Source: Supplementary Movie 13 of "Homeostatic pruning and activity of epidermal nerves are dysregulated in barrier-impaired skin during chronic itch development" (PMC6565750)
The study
The authors film sensory nerve endings in the ear skin of living, anaesthetised mice, comparing normal mice with Spade mice. Spade mice carry a Jak1 point mutation that impairs the epidermal barrier, and they develop itchy dermatitis.

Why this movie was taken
It is part of the calcium imaging of skin nerves. The animal is a Spade mouse whose ear has no visible lesions (score 0). Nav1.8-lineage sensory nerves carry tdTomato (red, shows nerve shape) and the calcium sensor GCaMP3 (green, brighter when calcium rises); overlap looks yellow. Intravital multiphoton stacks, projection depth 47 µm, covering epidermal and dermal nerves. Left panels: both channels; right panels: GCaMP3 only. Upper panels: XY view. Lower panels: side (XZ) view of the region in the dashed rectangle, skin surface at the top. Stacks every 90 s; clock h:mm:ss, from 0:00:00 to 1:24:00. Scale bars 10 µm.

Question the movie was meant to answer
Do nerve shape and nerve calcium change over time in this skin, and if so, where, when and how far along the fibres?

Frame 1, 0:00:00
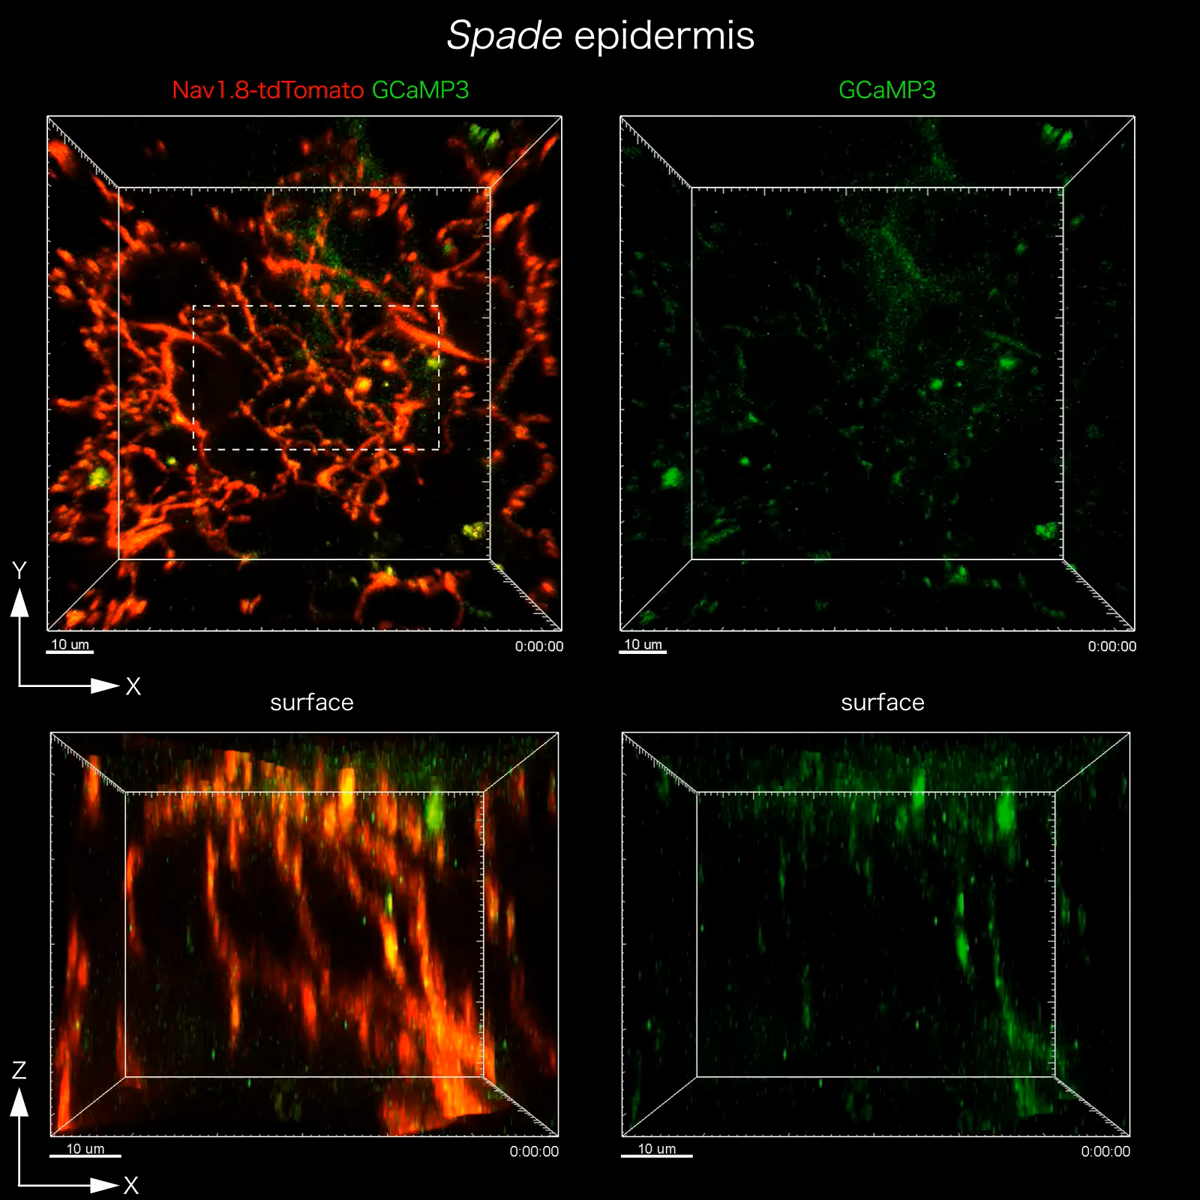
These are the outermost branches of Nav1.8-lineage sensory neurons, mostly nociceptors and itch-sensing fibres whose cell bodies lie far away in sensory ganglia. In the side view, tdTomato shows a thick bundle deep in the tissue, probably dermal, giving off thin fibres that climb through the epidermis and branch into a dense layer of terminals just below the surface. From other work, such endings normally stop beneath the tight junctions of the granular layer and are remodelled as keratinocytes turn over, so the barrier shields them from outside irritants. Depolarisation or opening of channels such as TRPs lets calcium in, which GCaMP3 reports. The Jak1 mutation weakens that barrier, so the movie tests whether endings change shape or calcium before lesions appear, and whether a rise stays local or travels down the fibre.

At the start, most of the arbor is quiet: fibres bright in tdTomato carry little GCaMP3 signal. Calcium appears raised only in patches, at a terminal near the surface and along a short stretch of an ascending fibre, with weaker signal in the deep trunk. A neighbouring superficial spot has little tdTomato, so it and the surface haze may be autofluorescence. One time point cannot separate activity from steady brightness.

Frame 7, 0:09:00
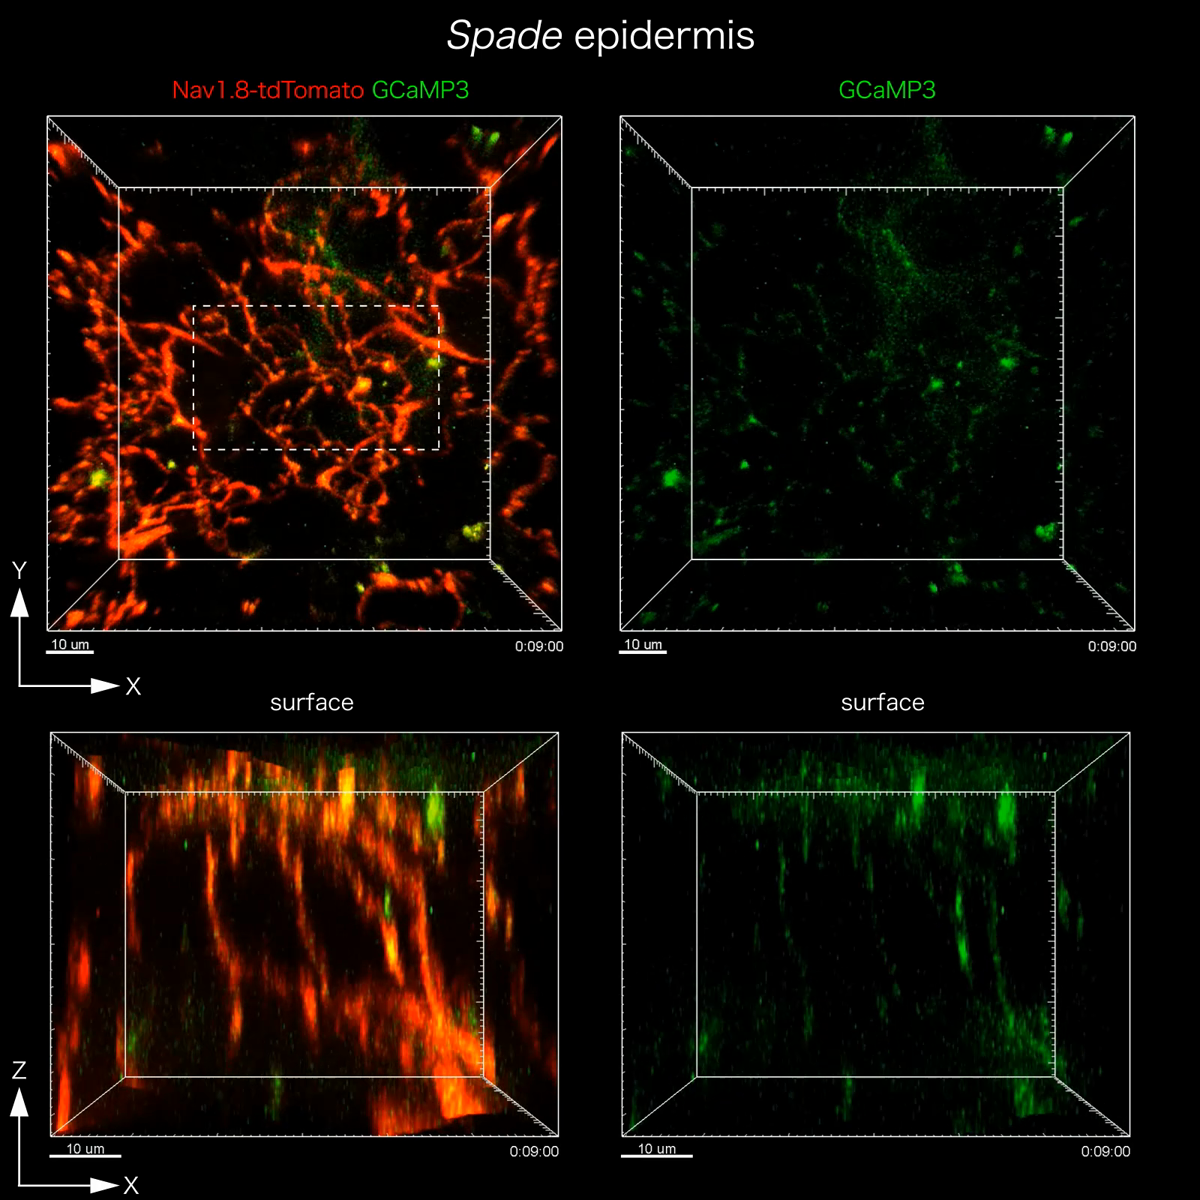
The nerve endings held steady for these nine minutes, with no clear calcium rise and no convincing growth or retraction. The same terminal near the surface and the same short stretch of ascending fibre stay bright in GCaMP3 throughout, while their neighbours remain dim. This argues against these patches being brief responses caught by chance. Sustained calcium, locally concentrated sensor or autofluorescence could each explain them. The tdTomato-poor superficial spot is just as constant, which fits autofluorescence better than nerve activity.

A straight, thick fibre loses some GCaMP3 signal, but its tdTomato also weakens, so a slight depth shift of the tissue is more likely than falling calcium. The deep trunk's signal becomes more diffuse without any front moving along it. The terminal layer keeps its depth beneath the surface, so this interval serves as a baseline, although the stacks shown are three minutes apart by the clock and could miss firing lasting only seconds.

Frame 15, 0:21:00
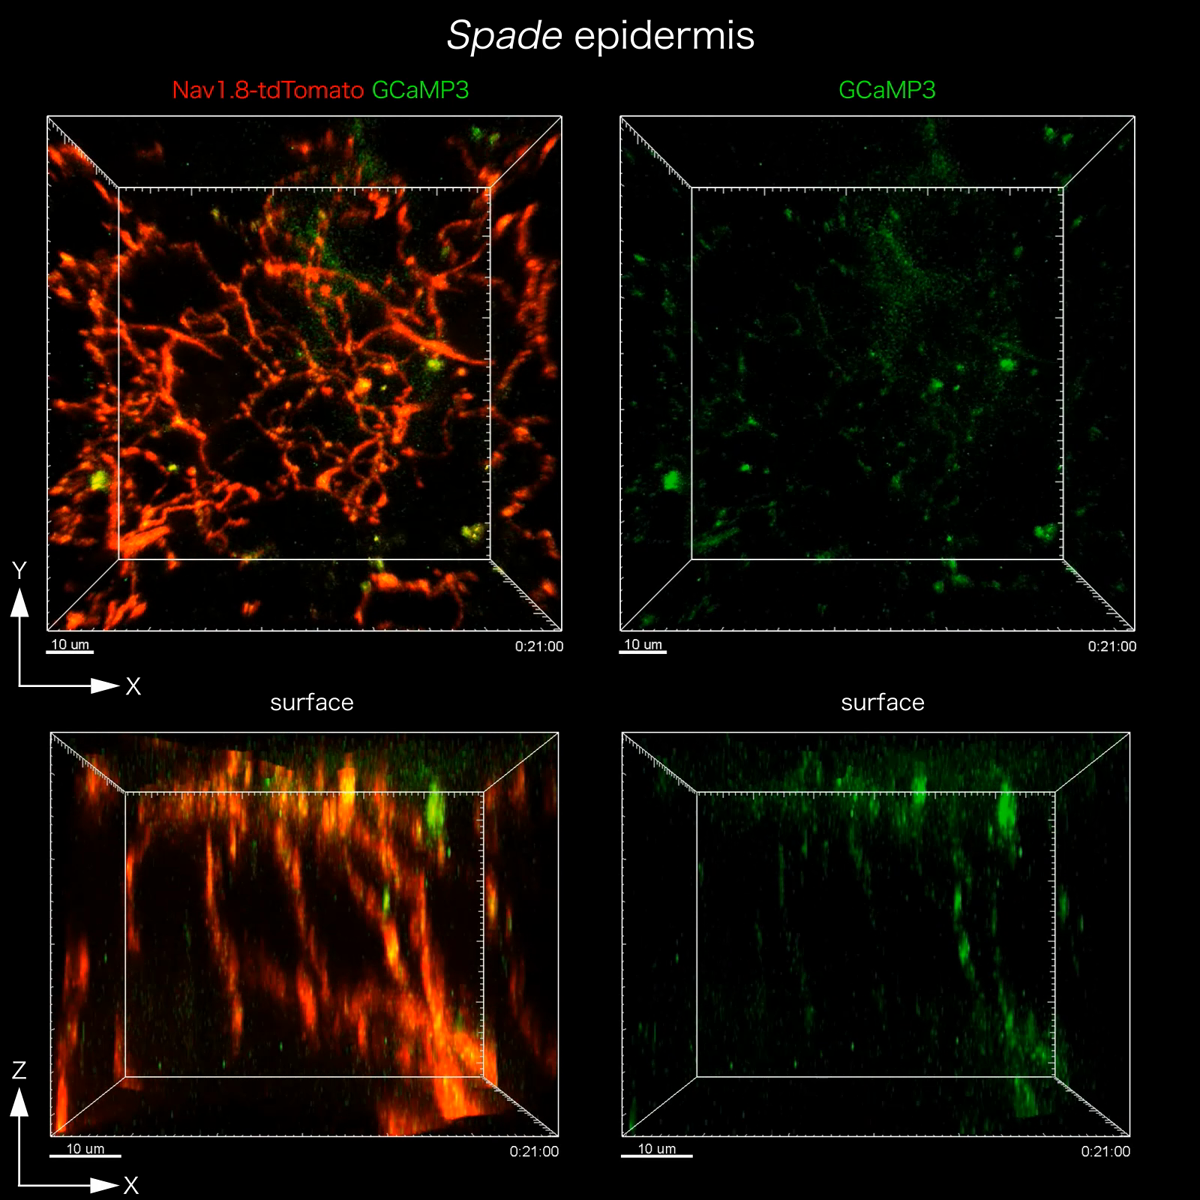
One superficial branch shows a possible first small calcium rise while the rest of the arbor stays at baseline. At 0:15:00 GCaMP3 brightens by roughly half or more along the inner part of this branch, where it meets other terminals, and by 0:18:00 it is back at baseline. tdTomato there barely changes, so extra nerve in focus explains it poorly. A brief opening of calcium channels, followed by clearance through pumps and exchangers, would fit. The rise is seen in a single stack and is hardly larger than the fluctuation of quiet fibres, so it has to recur before it counts as activity.

Nothing spreads from it. The bright stretch of ascending fibre keeps its GCaMP3 signal at the same depth, the bright terminal below the surface is essentially unchanged, and the deep trunk stays faint and diffuse. The main ascending fibres keep their routes and the terminal layer its depth; the small differences among the finest branches fit slight tissue movement better than growth or retraction. The steady tdTomato-poor spot still looks like autofluorescence.

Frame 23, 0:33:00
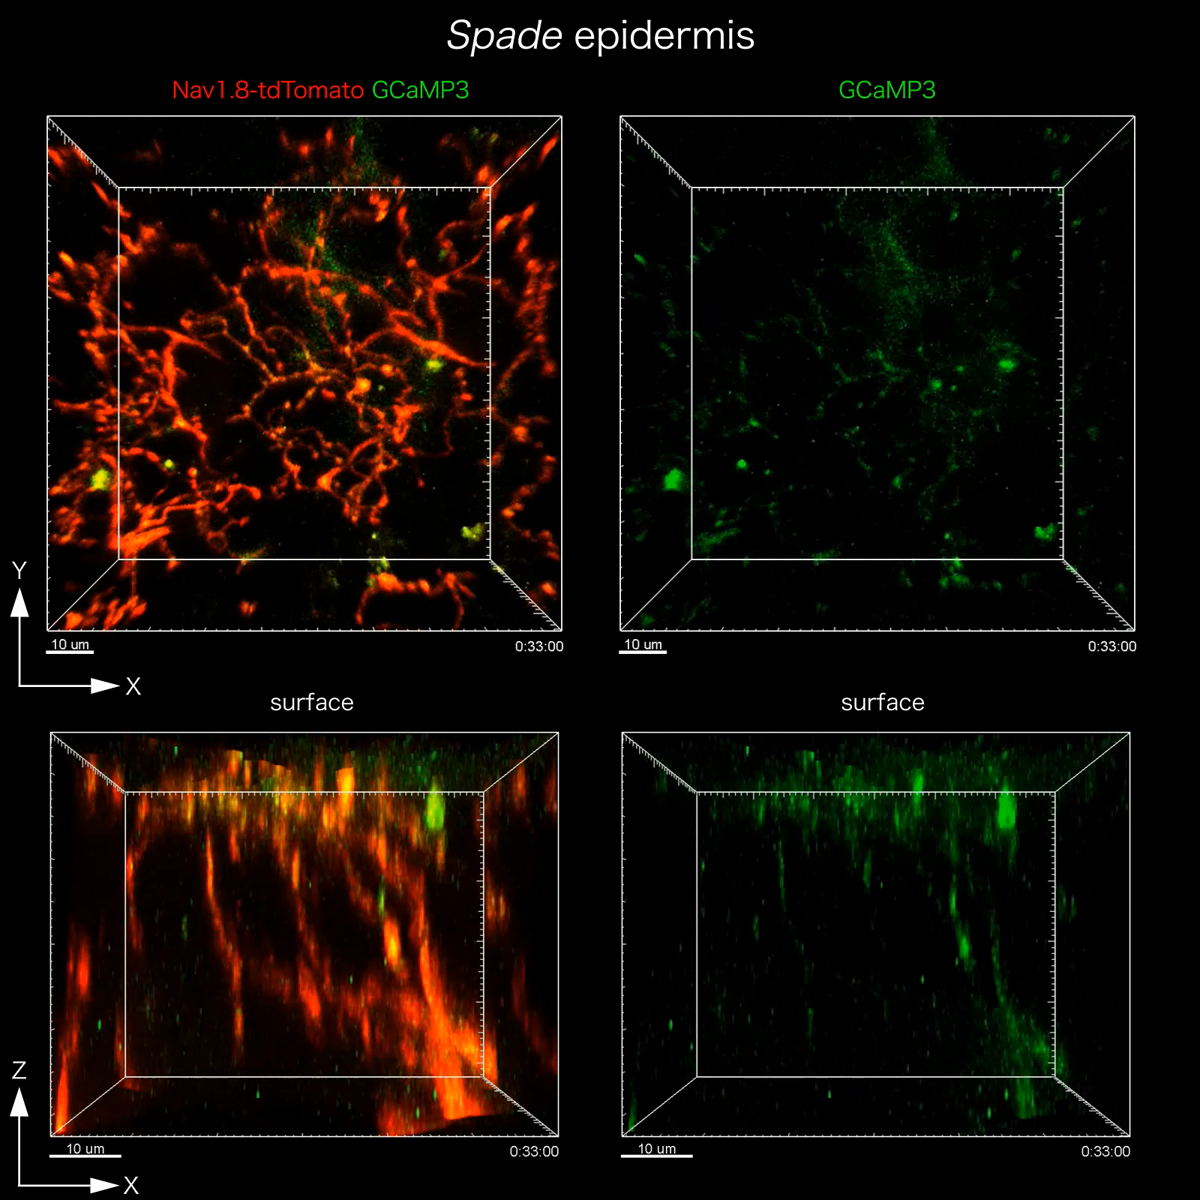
The branch that brightened at 0:15:00 raises its calcium again, so repeated activity confined to it is now plausible. At 0:24:00 GCaMP3 increases by about half along much of the branch and slightly more where it meets other terminals. The signal is gone at 0:27:00, returns near that junction at 0:30:00, and at 0:33:00 again traces several connected thin branches. tdTomato rises by less than a tenth at 0:24:00 and not at all at 0:33:00, so extra nerve in focus is a poor explanation. Short calcium entries, each cleared within a few minutes, would fit. Each rise is still weak and near the limit of background fluctuation; the evidence is that the same branch repeats.

Nothing has travelled down the fibres. The patch on the ascending fibre varies in brightness but keeps its depth and does not lengthen, and the deep trunk remains faint and diffuse. The ascending fibres keep their routes. Some superficial branches look thinner in tdTomato, but without a clear retracting tip this is not convincing pruning.

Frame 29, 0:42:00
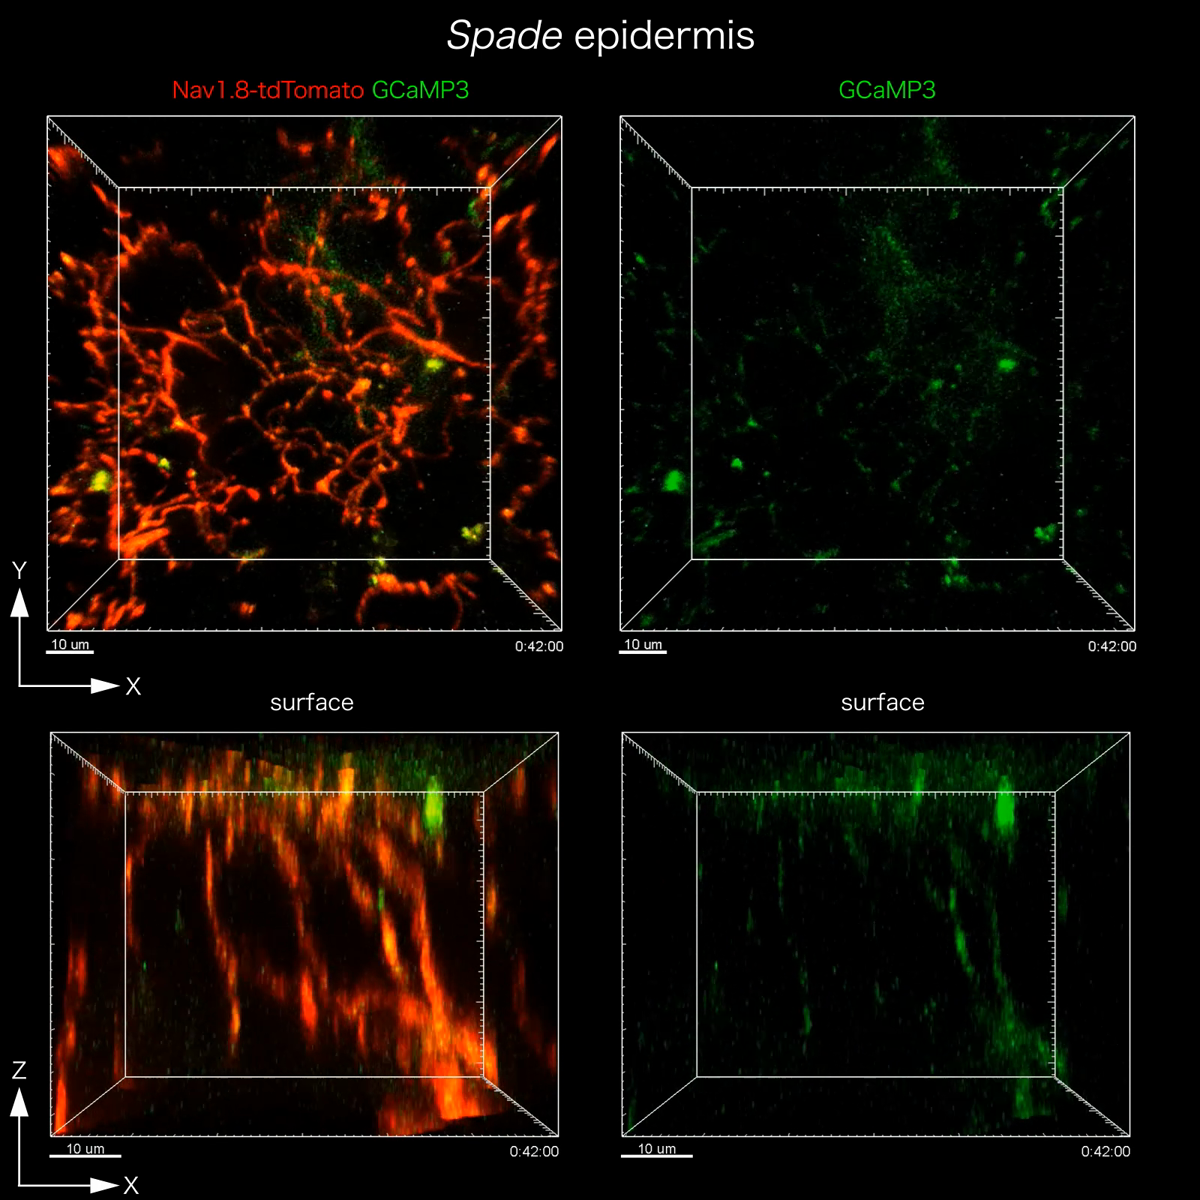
Calcium in the active branch climbs further and spreads to its outer part before returning to baseline. At 0:36:00 GCaMP3 nearly doubles at the tip and rises by about three quarters along the outer stretch; at 0:39:00 the outer stretch is nearly doubled, one swelling stands out, and the inner part is also raised. By 0:42:00 most of this has gone. tdTomato stays within a few per cent of its earlier level, so this is the most convincing of the weak rises so far and fits another local calcium entry cleared in minutes. Its return to baseline shows that the branch still handles calcium normally at this stage.

The rise stays within the superficial branch. The ascending fibre's patch becomes slightly dimmer at the same depth and the deep trunk shows no advancing signal, so nothing has visibly propagated. The fibres keep their routes, tdTomato still outlines the branch continuously, and there is no clear growth or pruning. The tdTomato-poor superficial spot stays bright as nerve signal falls, further supporting autofluorescence.

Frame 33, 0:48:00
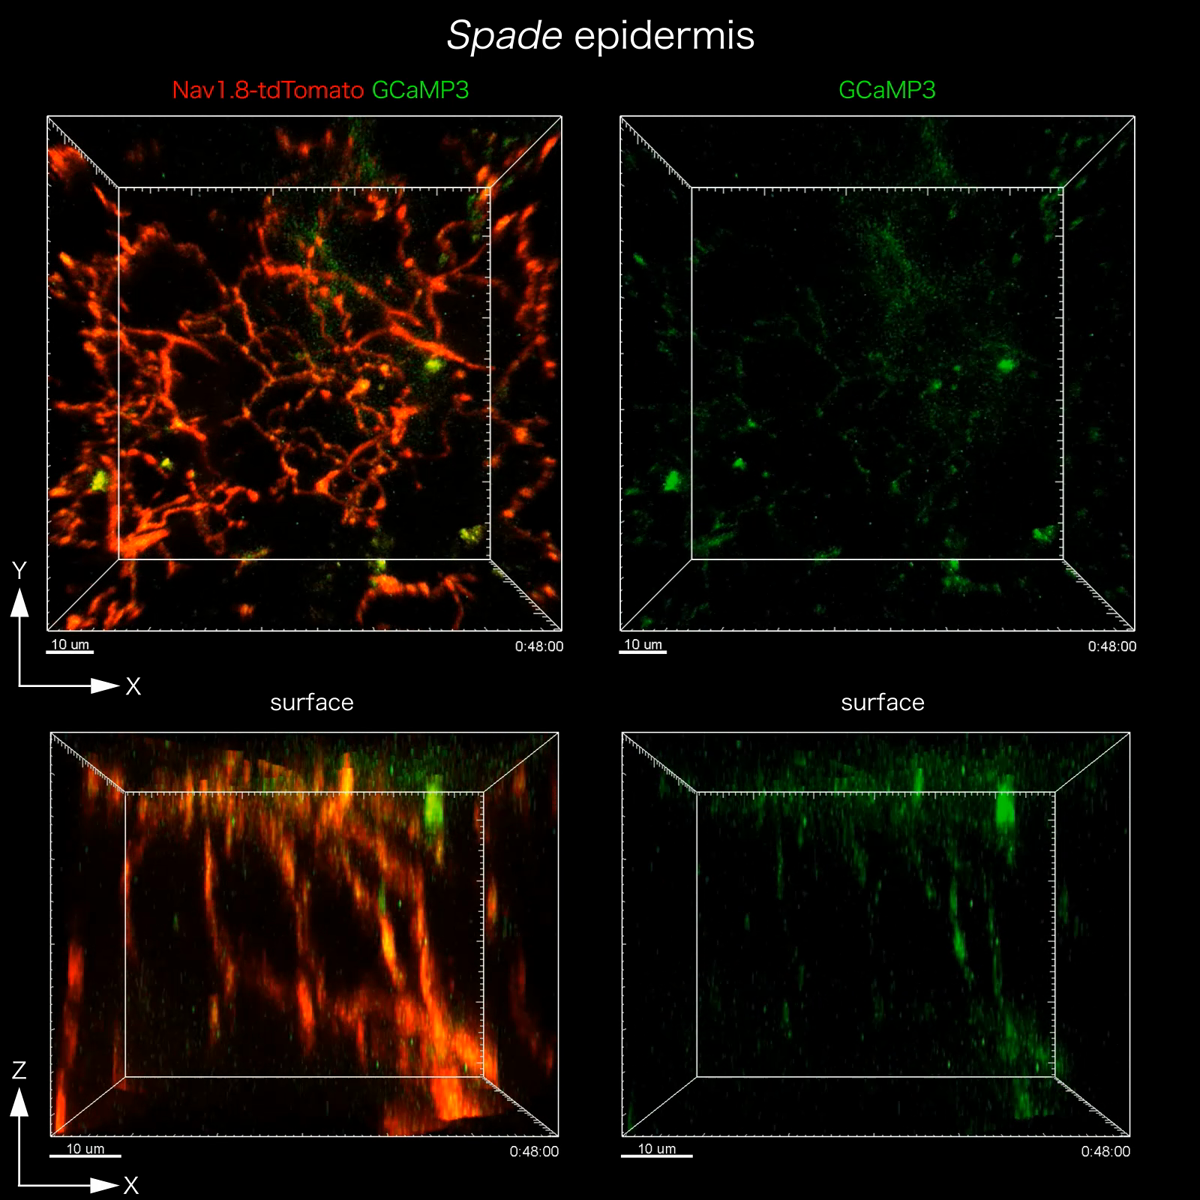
The nerve endings stay at their quiet baseline, and the branch that brightened repeatedly up to 0:39:00 does not do so here. At 0:45:00 and 0:48:00 its GCaMP3 is within the ordinary fluctuation of neighbouring quiet fibres, so the faint outline of thin branches that remains is probably resting sensor signal rather than a new calcium entry. The pause implies that the earlier rises were separate episodes rather than a steady climb.

The ascending fibre's patch looks compact again at the same depth, so its softening at 42 minutes was probably fluctuation rather than calcium clearance. Nothing advances between terminals and the deep trunk. The lower end of one thin ascending fibre fades and shifts slightly in tdTomato while its upper part holds its route. Without a terminal tip pulling back, slight tissue movement explains this better than pruning.

